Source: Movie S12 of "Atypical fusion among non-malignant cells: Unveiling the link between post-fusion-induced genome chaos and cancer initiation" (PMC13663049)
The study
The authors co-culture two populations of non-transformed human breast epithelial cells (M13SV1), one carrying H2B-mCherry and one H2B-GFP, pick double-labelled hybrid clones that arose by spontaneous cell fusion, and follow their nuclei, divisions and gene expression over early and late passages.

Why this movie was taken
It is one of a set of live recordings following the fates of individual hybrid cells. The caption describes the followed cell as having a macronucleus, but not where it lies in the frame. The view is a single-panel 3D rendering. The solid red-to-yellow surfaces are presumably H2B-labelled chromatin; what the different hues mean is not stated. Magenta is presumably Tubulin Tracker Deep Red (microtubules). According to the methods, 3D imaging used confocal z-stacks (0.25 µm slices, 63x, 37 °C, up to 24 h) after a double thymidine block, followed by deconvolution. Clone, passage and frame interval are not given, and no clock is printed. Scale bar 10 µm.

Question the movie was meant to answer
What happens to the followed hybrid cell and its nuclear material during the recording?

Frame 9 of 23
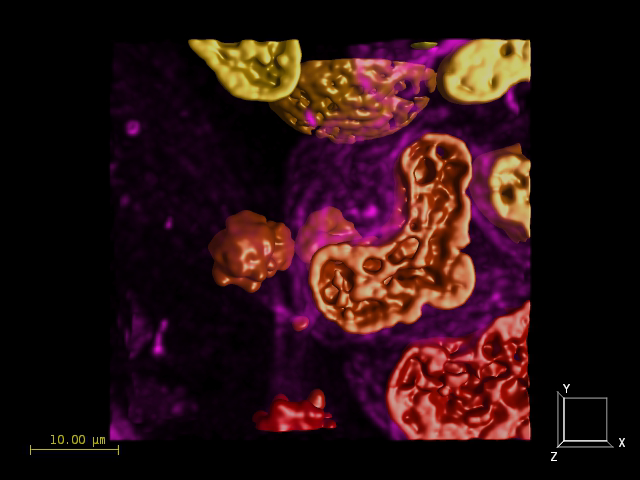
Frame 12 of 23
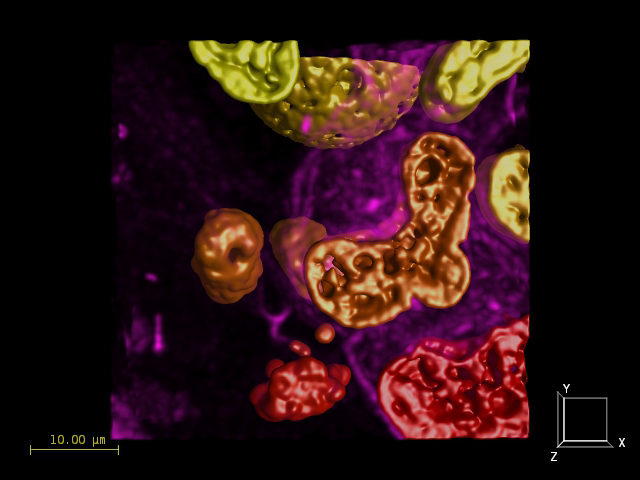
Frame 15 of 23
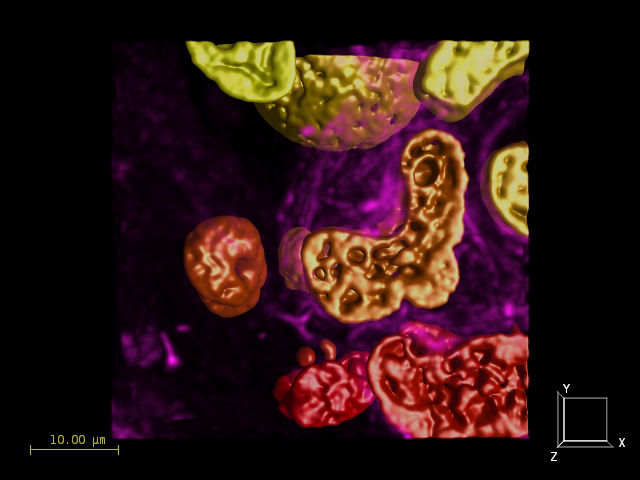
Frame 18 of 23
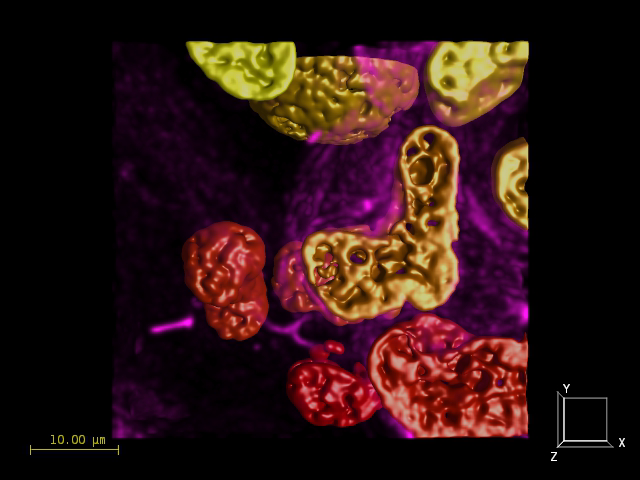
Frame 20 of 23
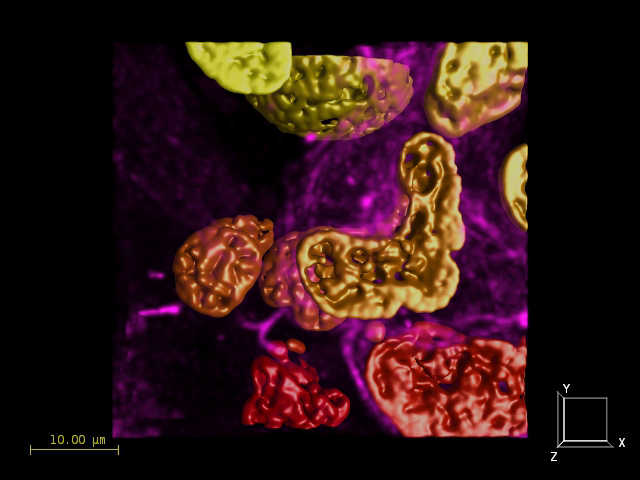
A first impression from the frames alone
A three-armed midbody-like microtubule bridge persists for about half the recording. Seen: tubulin collapses into a Y in frame 10, keeps its three arms until about frame 22 while the nuclei change shape, and loses its distinct stem in frame 23. Established: central-spindle microtubules are compacted into midbody bridges, and abscission normally cuts each side of a two-ended bridge. Inference: a three-ended bridge would raise the question of whether its arms are cut one by one and who inherits the junction. The frame interval is unknown, so persistence cannot be called a delay.

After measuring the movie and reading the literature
Three daughter nuclei stay joined by Y-shaped bridge
In one filmed three-way division of a fused human breast cell, the leftover spindle fibres gather into a three-armed bridge that is still present when the film ends; one two-way division in the same study keeps its straight bridge about as long.

First, what cannot be tested: there is one tripolar division with tubulin, seen only as a rendered projection. Depth, midbody proteins and membranes are not available.

At the end of division, microtubules between separating chromosomes are squeezed into a thin bridge, the midbody, which is later cut. The first reader saw a three-armed version, and it is there. One chromatin mass resolves into three in frame 7. Faint tubulin fans in frames 8-9 collapse into a Y in frame 10. A ring drawn round the hand-placed junction meets three arms in 14 of 14 frames at 9 px and 11 of 14 at 13 px, pointing towards the three nuclei. The same test on other bright tubulin points passes 19% of the time at 9 px but only 3.5% at both radii, so the Y is well above background although the small ring alone is weak. An earlier version with one misplaced junction gave extra peaks in frames 15, 17 and 18. The junction travels up to about 1.9 um between frames without coming apart. Two fibres crossing at different depths should show four ends and slide apart, so a real junction is the better reading (about 85%), but projection leaves the rival alive.

One correction: the Y does not end at frame 22. In frame 23 it is still three-armed near the junction; the lower arm fails farther out, where a nuclear lobe overlaps it and signal remains in the raw pixels. A first cut is possible, not shown.

Persistence is not evidence of delay. In the one bipolar tubulin movie, S1, the bridge also lasts to the end, about 13 distinct frames once repeated frames are removed. Neither interval is stated, so minutes cannot be compared. HeLa bridges keep their microtubules about 90 minutes on average.

The context came from the supplements. This file is pixel-identical to Movie S3, captioned as tripolar mitosis; S12's caption, about two giant cells, does not fit. S4 and S13 are also one file. So the authors already identify the tripolar division, but no mention of the bridge was found in the text searched. Fig. 2c and Fig. 3b could not be opened.

Tripolar division with cytokinesis failure is known (PMC13325660). Searches of titles and abstracts found no three-ended midbody, but a Y is what three half-spindles sharing one midzone should give (inference). What is left as new is a description from one cell: modest interest. Raw z-stacks, a midbody-ring marker, a membrane label and a longer record would decide whether arms are cut in order and whether joined daughters re-fuse.

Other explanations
1. Two bridges, or a bridge and neighbour microtubules, crossing at different depths. For: projection; bright neighbour fibres near the upper-right arm; 19% of background points show three peaks at 9 px. Against: three ends not four, origin from the fans, three arms kept while the junction moves. About 11%.
2. Primary cilium, debris or render artefact. Against: arises from the spindle fans between separating chromatin. About 2%; other causes 2%.
The next items concern fate and can be true together with the main explanation:
3. Incomplete third furrow, leaving two nuclei in one cell. For: left and upper-right nuclei approach in frames 20-23; in S14, captioned tripolar, one cell ends with three nuclei beside a small one (1 movie). Untested without a membrane label. About 15%.
4. Frame 23 is the first arm cut. For: bottom arm fails at 13 px. Against: signal persists under an overlapping nuclear lobe. About 15%.
5. Tubulin dye prolonging the bridge: would apply to S1 too; untested.

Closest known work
Nearest: PMC13663049, the source (opened): the same recording, captioned tripolar mitosis. What is left as new is only the description of the three-armed bridge and its span.
PMC13325660 (opened by keyword): spontaneous tripolar mitosis with cytokinesis failure during or after it. Same division type; no three-ended bridge in the passages returned.
PMC6721694 (opened by keyword): multipolar divisions in heated cancer cells; bridges described between two daughters.
PMC5575028 (opened by keyword): embryos dividing into three cells; no midbody imaging returned.
PMC10908825 (opened by keyword): two-ended bridge in HeLa, microtubule cut about 90 min, membrane cut about 185 min on average; a yardstick for timing.
Searches for three-way or Y-shaped midbodies (also 18, 25, 26, 33) gave no direct report, but cover titles and abstracts of open papers only.

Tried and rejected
Skeleton branch detection: many false branches; used only for candidate junctions. First ring test: fixed threshold, frame 18 misplaced, extra peaks in frames 15, 17 and 18; replaced by a check with a background control. Ring test on the hand-placed S1 bridge: two to five peaks on a broad bridge, so not a clean negative; S1's lack of a third arm is by eye. Junction steps in a check used the old frame 18 position (up to 2.5 um); corrected to about 1.9 um. Hue as depth: follows image height. Timing from '24 h' over 23 frames: interval not stated. S1 has repeated frames (1=2, 3=4, 20=21, 22=23), so its span was recounted.

